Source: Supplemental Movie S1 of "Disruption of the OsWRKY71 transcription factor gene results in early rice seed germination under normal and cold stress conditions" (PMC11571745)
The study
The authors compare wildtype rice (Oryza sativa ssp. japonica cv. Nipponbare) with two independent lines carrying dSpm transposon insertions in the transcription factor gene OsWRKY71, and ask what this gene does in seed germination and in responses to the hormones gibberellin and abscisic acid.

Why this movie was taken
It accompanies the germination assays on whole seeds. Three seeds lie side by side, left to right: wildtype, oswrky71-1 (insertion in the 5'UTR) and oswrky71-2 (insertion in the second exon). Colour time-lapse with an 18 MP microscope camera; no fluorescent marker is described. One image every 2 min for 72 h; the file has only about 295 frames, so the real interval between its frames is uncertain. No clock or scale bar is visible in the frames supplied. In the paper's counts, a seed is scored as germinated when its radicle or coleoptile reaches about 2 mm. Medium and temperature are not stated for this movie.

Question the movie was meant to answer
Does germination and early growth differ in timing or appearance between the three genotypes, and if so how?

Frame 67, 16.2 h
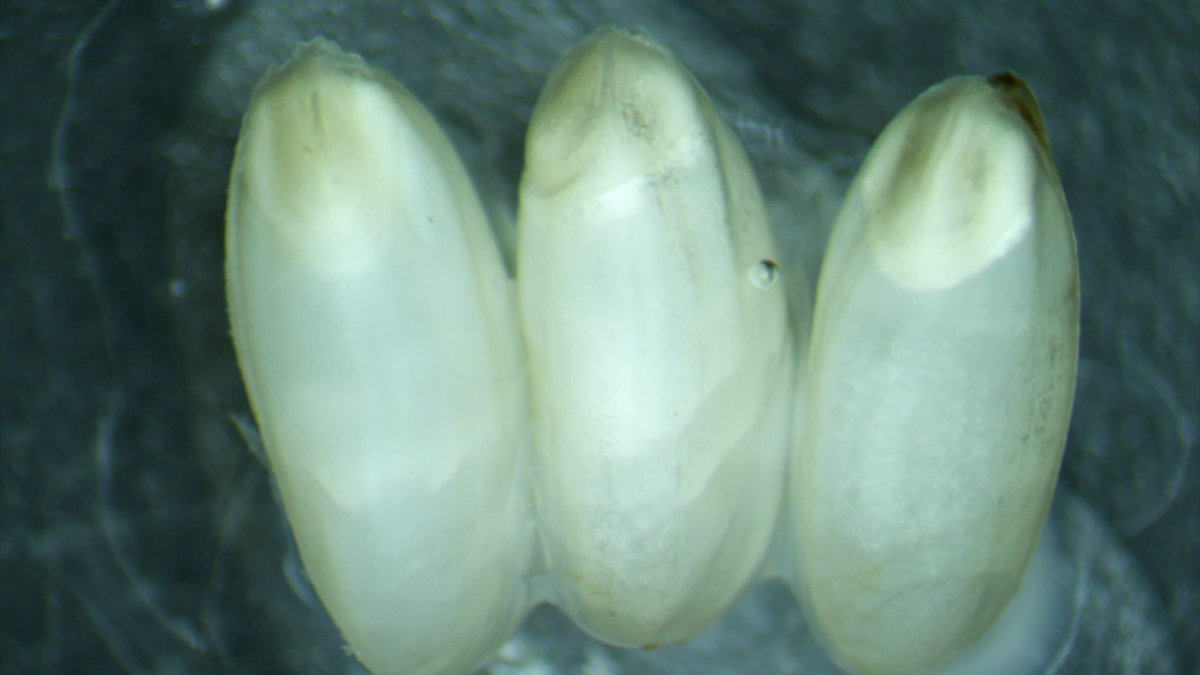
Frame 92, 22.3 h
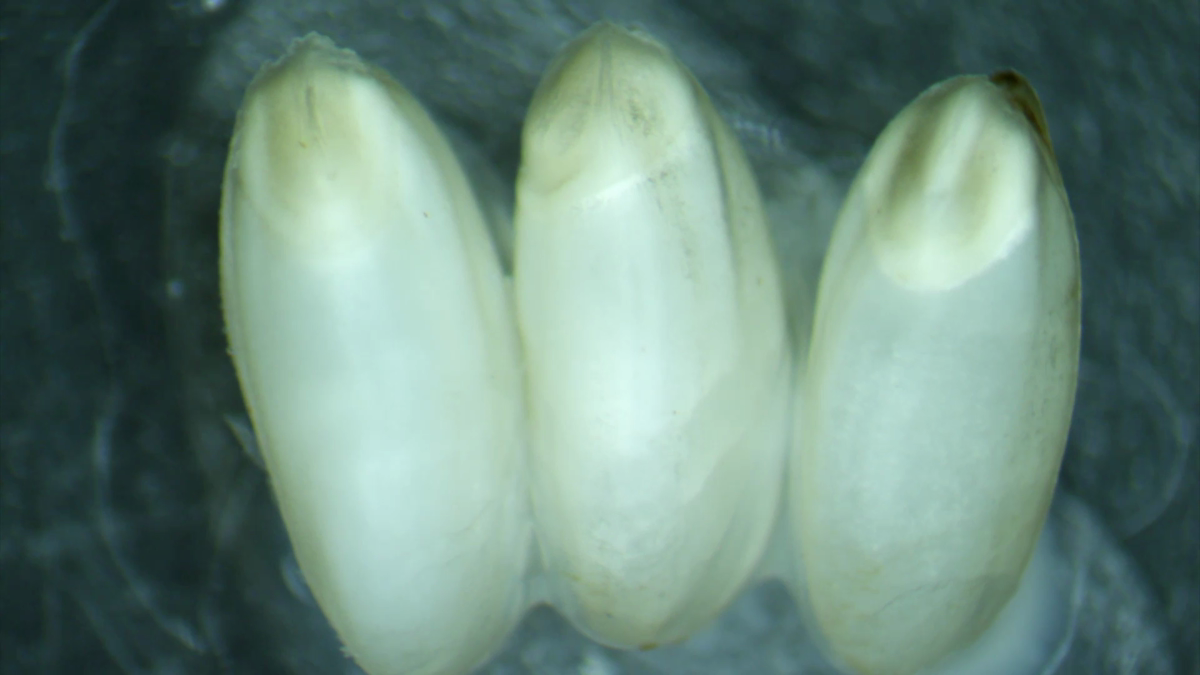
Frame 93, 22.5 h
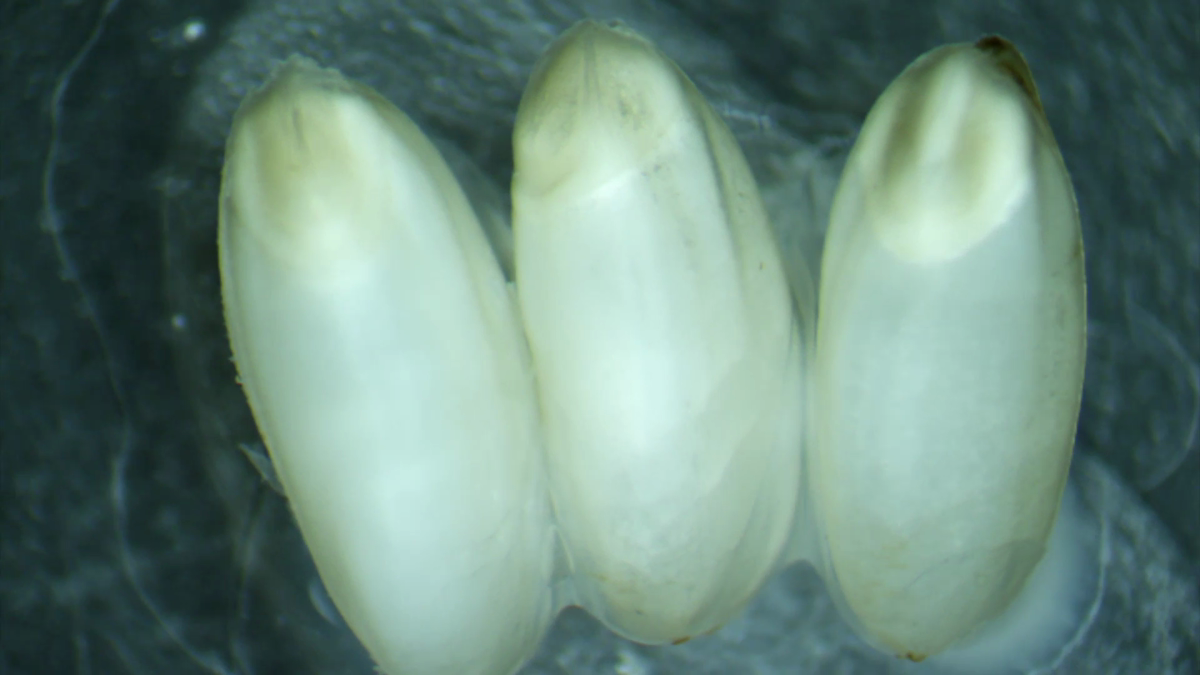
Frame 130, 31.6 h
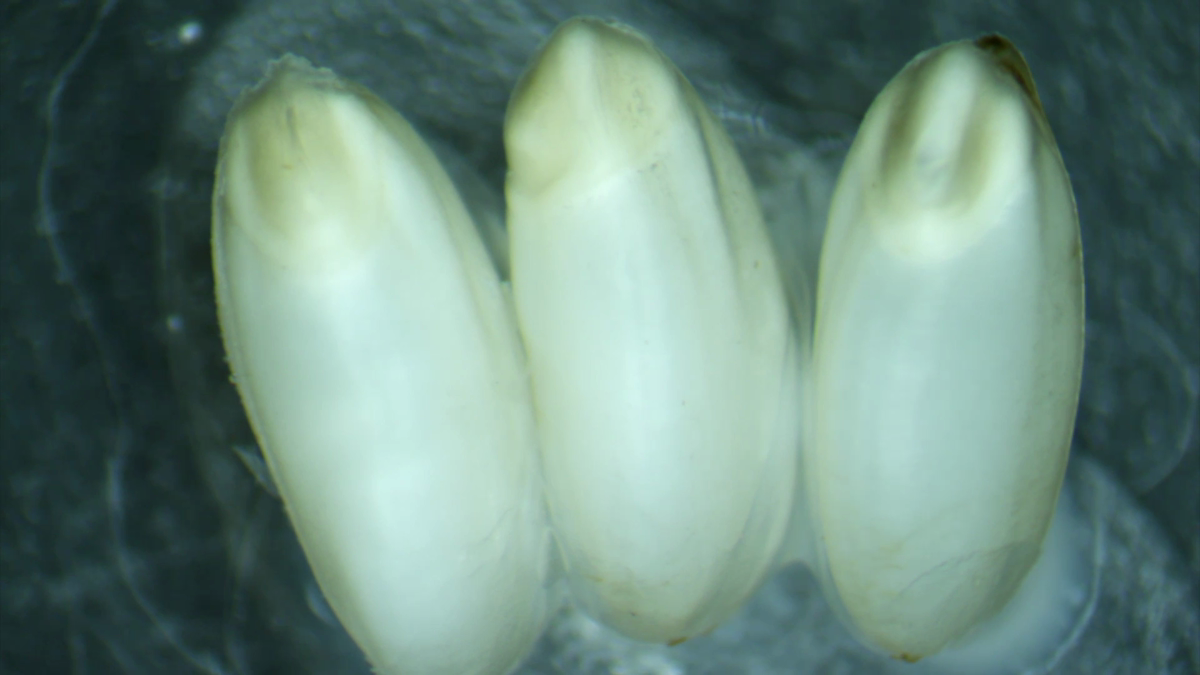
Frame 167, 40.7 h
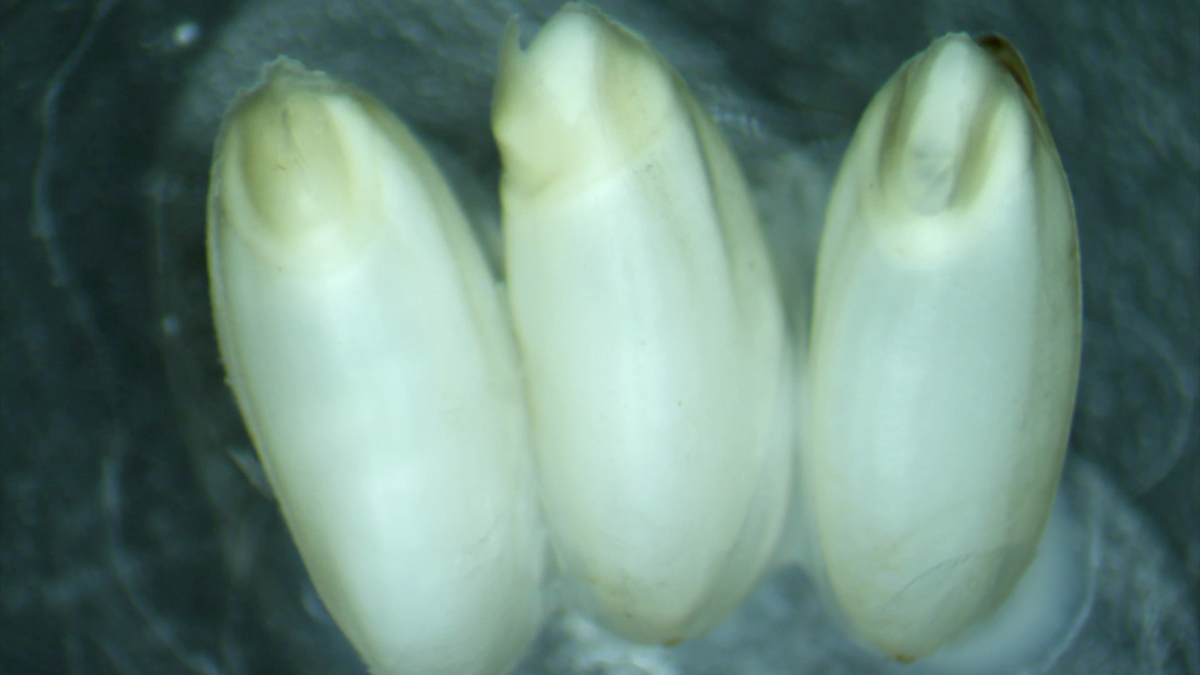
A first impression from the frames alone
The grain whose endosperm evened out first was the last to rupture. Frames: in wildtype the embryo–endosperm border goes from crisp at 12.2 h to blurred at 14.2 h, and the last endosperm zone is gone by about 19 h. The oblique oswrky71-1 zone edge lasts until about 27 h, and the oswrky71-2 embryo border is still distinct past 20 h. Rupture runs the other way: both mutants open at about 37–39 h and wildtype at about 42 h. Inference: if the loss of zoning reports bulk hydration or softening beside the scutellum, the earlier mutant ruptures cannot be explained by faster wetting or earlier reserve softening. That would put the difference in the axis (growth or wall loosening) or in the strength of the covering. It bears on OsWRKY71 because earlier aleurone work emphasised its repression of amylase. With one grain each, the order may be chance.

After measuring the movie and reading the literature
Endosperm patches do not explain when seeds burst
In three rice grains, one per genotype, the wildtype grain lost its endosperm patches before one mutant grain yet tore open later, but the second mutant is ambiguous, the patches are probably soaking cracks, and the paper already shows that early germination does not strictly need the endosperm.

Rice grains in water whiten in patches before the embryo bursts its covering. The first reader saw wildtype even out first and burst last, and argued that the mutants' early germination must lie in the axis or covering. That needs zone loss to be calibrated against water, amylase or softening, and many grains. Neither can be done here: there are three grains, one per genotype, and no other movie.

What is seen holds clearly in 1 of 2 mutant grains. Wildtype's embryo border softens while a groove in the same embryo keeps its contrast, and its last endosperm edge vanishes over frames 72-76, near 18 h. In oswrky71-1 the oblique edge survives to about frames 105-115, although a second edge measure failed there. Wildtype splits at frames 173-175, about 42 h, after a flap frees in oswrky71-1 at frames 155-165.

oswrky71-2 is ambiguous. Its embryo border stays sharp, a lower edge persists, and thin distal lines remain at the last frame; scored that way it supports the reader. But its main upper edge drops into the mottled background by about frame 42, before wildtype's last edge, and I find no discrete tear near 37-39 h, though the detector barely marks the oswrky71-1 flap either. Embryo orientation differs, and the view jumps at 92/93.

The cause of the zones is untested. Sharp, angular wildtype patches arising within frames 6-14, a collapse within four frames, and persistent thin lines in oswrky71-2 suggest soaking cracks plus patchy wetting, as known in soaked dehulled rice. Diffuse whitening and gradual fading of other edges speak for wetting instead. Either way, zone loss does not show that reserve softening is excluded.

The conclusion is largely in the source paper. Isolated mutant embryos germinate early (T50 about 42 versus 45.5 h), and the authors say the endosperm is not strictly required and propose wall loosening and epiblast weakening. The effect is larger in whole seeds, on water and, by the authors' counts, on agar, so a non-embryo part remains possible. Coverings are already known to limit rice emergence. What is left as new is the zone-loss order in three grains.

One unreported detail: abrupt brightening of the embryo surface at frame 67 (oswrky71-2) and frame 100 (oswrky71-1), in 2 of 2 mutant grains. It lacks the wildtype slit, so early release of the coat and simple re-wetting both fit. I rate the finding low.

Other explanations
Likelihoods overlap, since some can act together. (1) Zone loss reports hydration or softening, so the inverse order places the mutant effect in axis or covering (first reader): about 15% as an inference from this movie. For: wildtype vs oswrky71-1, and oswrky71-2 if scored by border or last edge. Against: oswrky71-2's main edge fades first; zone loss is uncalibrated; n=1 each. (2) Orientation and optics contribute: about 45%. For: wildtype embryo face-on, oswrky71-1 oblique, oswrky71-2 slightly rotated. Against: the f72-76 collapse and the border softening happen without a jump and with a stable groove control. (3) Chance: cannot be excluded; wildtype would clear first of three grains by chance one time in three. (4) Wildtype truly imbibes faster genetically: about 5%, untested.

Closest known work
Nearest: PMC11571745, the source (opened): same conclusion by isolated embryos and RNA-seq; left as new is only the zone-loss order in three grains. PMC9629786 (opened): soaked dehulled brown rice cracks, filmed at high speed; no germination or crack fading in the passages read. PMC4981591 (opened): coleorhiza is the main barrier to rice radicle emergence and protrudes from the pericarp first; endosperm mainly nutritive; no OsWRKY71 in passages read. PMC4174136 (opened): qLTG3-1 linked to vacuolation and weakening of tissue covering the embryo; no time-lapse. Search results only, not opened: PMC7002630, PMC4473977.

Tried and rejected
Fixed window for the wildtype embryo border was misplaced; replaced by tracked profiles. Late values of the oswrky71-2 upper window dropped as contaminated by the embryo border. Moving edge measure failed on oswrky71-1, and its wildtype blank reads about 1%, its oswrky71-2 blank 0.9-2.3%, so weak edges there are below detection. Frame differencing finds the wildtype split (positive control) but barely marks the oswrky71-1 flap, so its silence in oswrky71-2 is weak evidence. Background registration at 92/93 was inconsistent and cannot say whether camera or grains moved. Treating f67/f100 as ruptures was not adopted.

